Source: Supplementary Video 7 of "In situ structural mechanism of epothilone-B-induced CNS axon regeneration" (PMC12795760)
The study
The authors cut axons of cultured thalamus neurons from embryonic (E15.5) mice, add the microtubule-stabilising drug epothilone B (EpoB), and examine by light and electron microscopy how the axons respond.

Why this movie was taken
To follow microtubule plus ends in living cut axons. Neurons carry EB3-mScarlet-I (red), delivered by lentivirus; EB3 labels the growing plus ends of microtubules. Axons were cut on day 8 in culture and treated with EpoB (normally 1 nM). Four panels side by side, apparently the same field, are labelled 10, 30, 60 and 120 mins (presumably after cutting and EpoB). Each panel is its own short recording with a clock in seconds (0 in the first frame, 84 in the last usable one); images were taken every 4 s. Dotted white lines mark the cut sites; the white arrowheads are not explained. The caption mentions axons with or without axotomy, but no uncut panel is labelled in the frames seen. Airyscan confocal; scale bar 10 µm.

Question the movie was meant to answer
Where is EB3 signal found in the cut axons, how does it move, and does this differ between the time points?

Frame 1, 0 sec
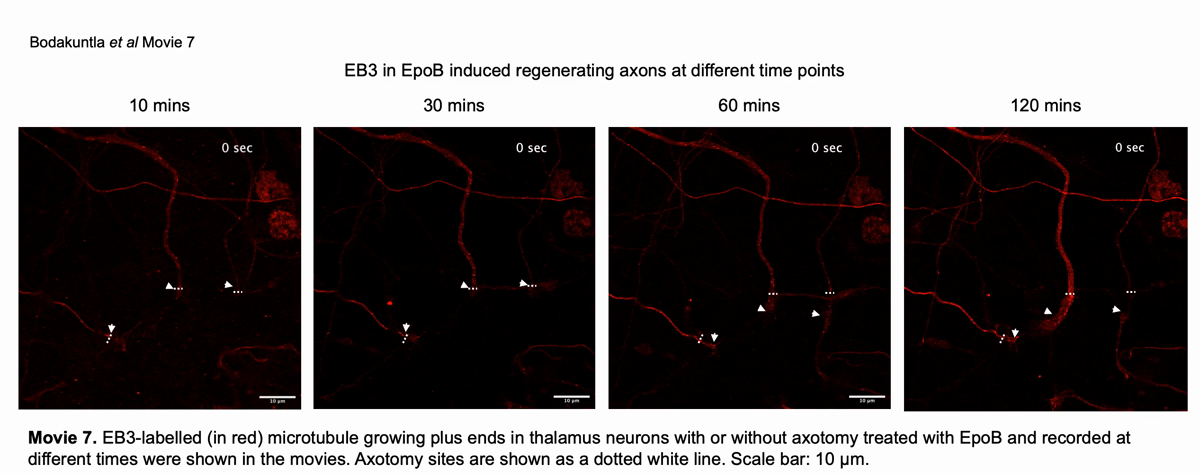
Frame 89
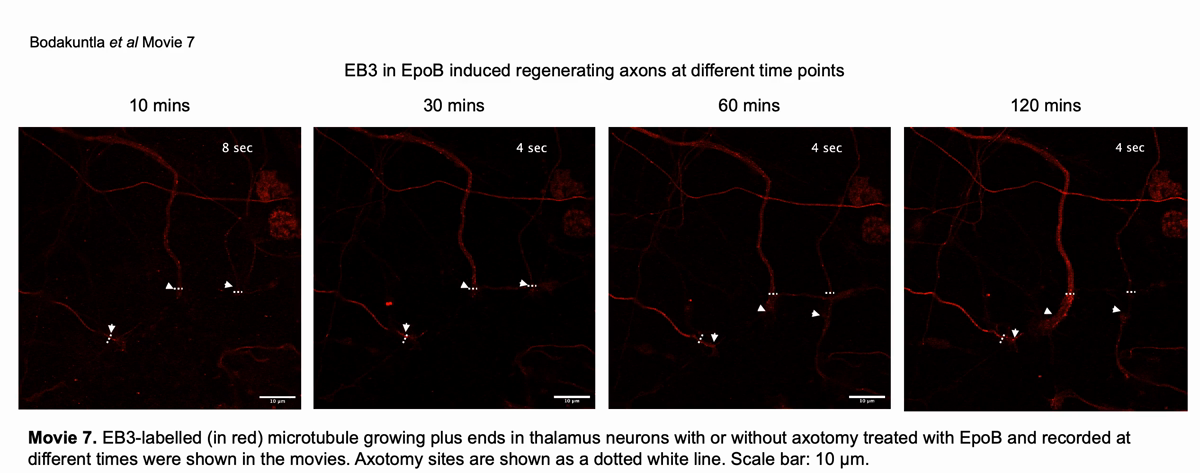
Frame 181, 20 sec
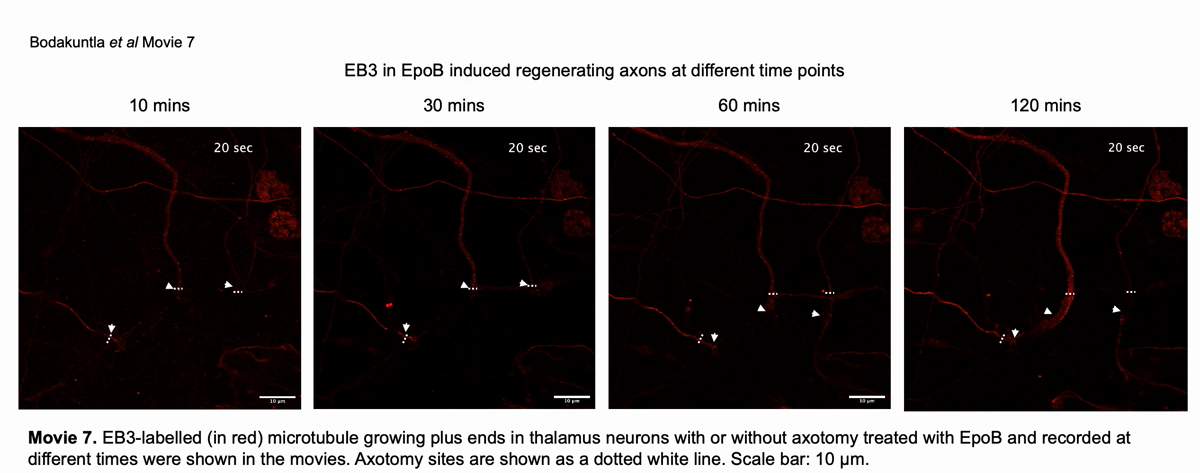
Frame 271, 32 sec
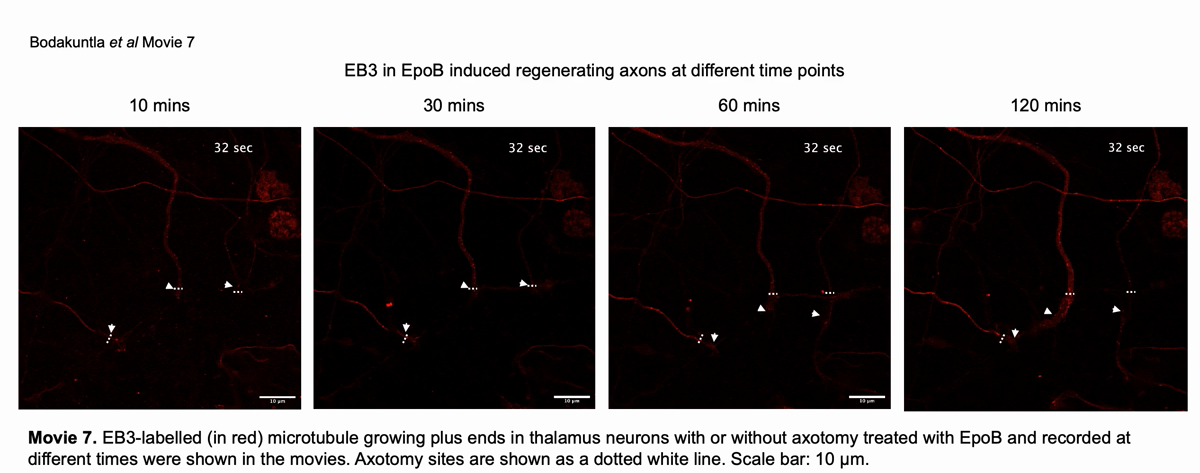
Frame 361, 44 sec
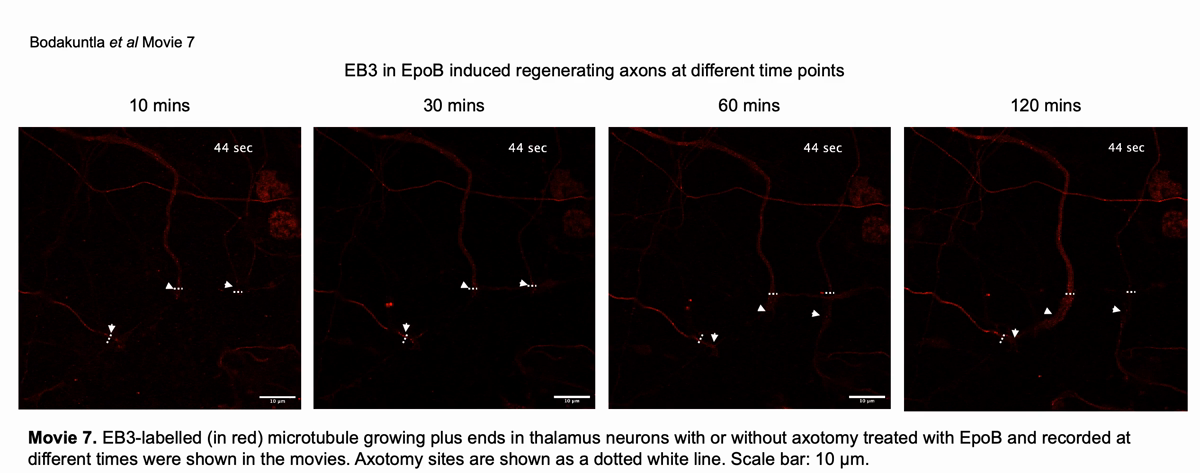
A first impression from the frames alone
The whole visible shaft of the thick axon is thicker and richer in EB3 at 120 min, not only its new tip. Seen: in the 0 s images the thick axon is a fairly thin line at 10 and 30 min. At 120 min it is a broad, grainy cable along tens of microns upstream of the cut. The uncut crossing axon gets brighter but stays thin, so gain or expression alone does not explain the greater width. Inference: microtubule mass may have built up through the shaft (new polymer, polymer retained by EpoB, or delivery from the soma), with the tip extension as the visible end of a shaft-wide response. Swelling after injury, flattening onto the substrate, or focus could also widen it.

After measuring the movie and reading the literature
One cut axon's end brightens but barely widens
In one of three cut, drug-treated axons, the last 30 or so micrometres before the cut showed about twice as much signal from a microtubule-tip protein at two hours as at 30-60 minutes, but most of that stretch was hardly wider, the shaft further upstream was nearly unchanged, and a focus effect was not ruled out.

What could not be tested comes first: there is no z-stack, cytosol or membrane fill, tubulin label or EpoB-free EB3 recording, and the pattern below occurs in 1 of 3 cut axons. Focus is therefore open, and microtubule mass was not measured.

The first reader saw the thick cut axon become a broad cable along its whole visible shaft by 120 min and suggested a shaft-wide gain of microtubules. One part of this fails and one part holds for this axon.

The width claim largely fails. Median width is 0.95, 0.93, 0.89 and 1.02 µm at 10, 30, 60 and 120 min, a 7-15% rise. Clear widening (1.4-1.6x) is confined to about the last 7 µm before the cut, continuous with the broad new tip; elsewhere most blocks are near 1.0, with one at 1.33. Brightening the 30 or 60 min image about twofold reproduces most of the cable look, while the same measure detects a synthetic 1.3-fold stretch.

The EB3 rise holds, but only distally. Signal per length at 120 min, relative to 30-60 min, is 2.7x at the cut, about 2x out to 28 µm and 1.0-1.2x beyond 34 µm. The distal-to-upstream ratio within one image goes 0.46, 0.66, 0.65, 1.22, which uniform gain or expression cannot produce. The signal is also smoother. Diffuse or lattice-bound EB3 would fit, but comets were not counted; high EB3 expression is known to label shafts and cytoplasm.

Several measurements go against an axon-specific, injury-graded response. The lower-left cut axon brightens most away from its cut (1.06x near it, 2.41x at 13-16 µm), and the right one does not rise near its cut. The uncut crossing axon rises 1.3-1.5x on its right side and cell bodies about 1.4x. The upstream step lies at the bend, where the shaft becomes a wider bundle, so other neurites may dilute an upstream rise. The three other movies opened cannot test any of this.

Extended Data Fig. 5a appears to show this same axon, visibly brighter on the cell side of the cut at 2 h; the text uses it only for EB3 at the tip. Delivery of tubulin clusters to the injury is already proposed there. Local microtubule growth near cuts is known in worms and at mouse axon tips. What remains new is a distance profile in one axon.

Verdict: no shaft-wide thickening; a distal EB3 rise in one of three cut axons, about even odds of being biological, cause unknown, of modest interest.

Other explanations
(1) Local focus, z-tilt or uneven brightness: about 35% as main cause. For: no z-stack mentioned in the EB3 method; crossing axon brightens x1.3-1.5 on its right and about x1.1 on its left; cell bodies x1.4; the axon has shifted and straightened. Against: crossing-axon width is constant, the right cut axon does not rise, and the effect is 1.9-2.7x. Untested directly.
(2) Display brightness making a line look thicker: demonstrated by synthetic brightening; about 85% as main cause of the apparent shaft widening. Does not explain the intensity ratio.
(3) Uniform gain or expression as sole cause: under 5%, because upstream signal is nearly unchanged.
(4) Swelling or flattening of the stump: fits the last 7 µm and the paper's swollen stump at 15 min; along the shaft would need growth in depth. About 15% as contributor there. Untested.
(5) More growing plus ends: the smoother signal argues against separate comets, but dense overlapping comets also look smooth; about 15%. Comets not counted.
(6) Another neurite joining distally, or upstream dilution by bundled neurites hiding a longer rise: about 15%. Not excluded.
These overlap and do not sum to one.

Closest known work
Nearest: PMC12795760 (the source, opened): ED Fig. 5a appears to display the same axon; it reports tip EB3 only. Left as new: the measured distance profile and the near-constant width, in one axon.
PMC9005196 (opened, passages): worm EBP-2 comets counted within 14-15 µm of the cut at 1 h; the dyn-1 effect is seen near the cut, not nearer the soma. Same: local plus-end response in the stump. Differs: organism, comet counts, no drug.
PMC4892358 (opened, passages; review): axotomy raises growing microtubules locally at the injury in worms and microtubule dynamics at tips of severed mouse neurons. Differs: no bulk EB3 profile, no EpoB in the passage read.
PMC12876149 (opened, passages): EB3-GFP in adult RGC/DRG neurites; excludes high expressors, where EB3 labels shafts and cytoplasm, which limits reading bulk EB3 as polymer.
PMC5561650 (opened, passages): Drosophila EB1-GFP after axotomy, comet polarity; no stump gradient in the passages read.
PMC5107872 and PMC9897914: abstract openings only.

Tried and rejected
Whole-shaft thickening: rejected by FWHM and distance profiles. Uniform gain or expression as sole cause: rejected by the distal/upstream ratio. Bleaching: strong in all panels (120 min 482 to 181; 30 min also falls abruptly to 52 near 80 s, probably focus), so early time points were used. Time-averaging blur: widths measured frame by frame. Saturation: little in the first 120 min image (99.9th percentile 246, labels included). A rule for cut axons: fails, 1 of 3. Kymographs at 4 s were judged too crowded to count comets, so comet number is untested. Focus could not be tested.

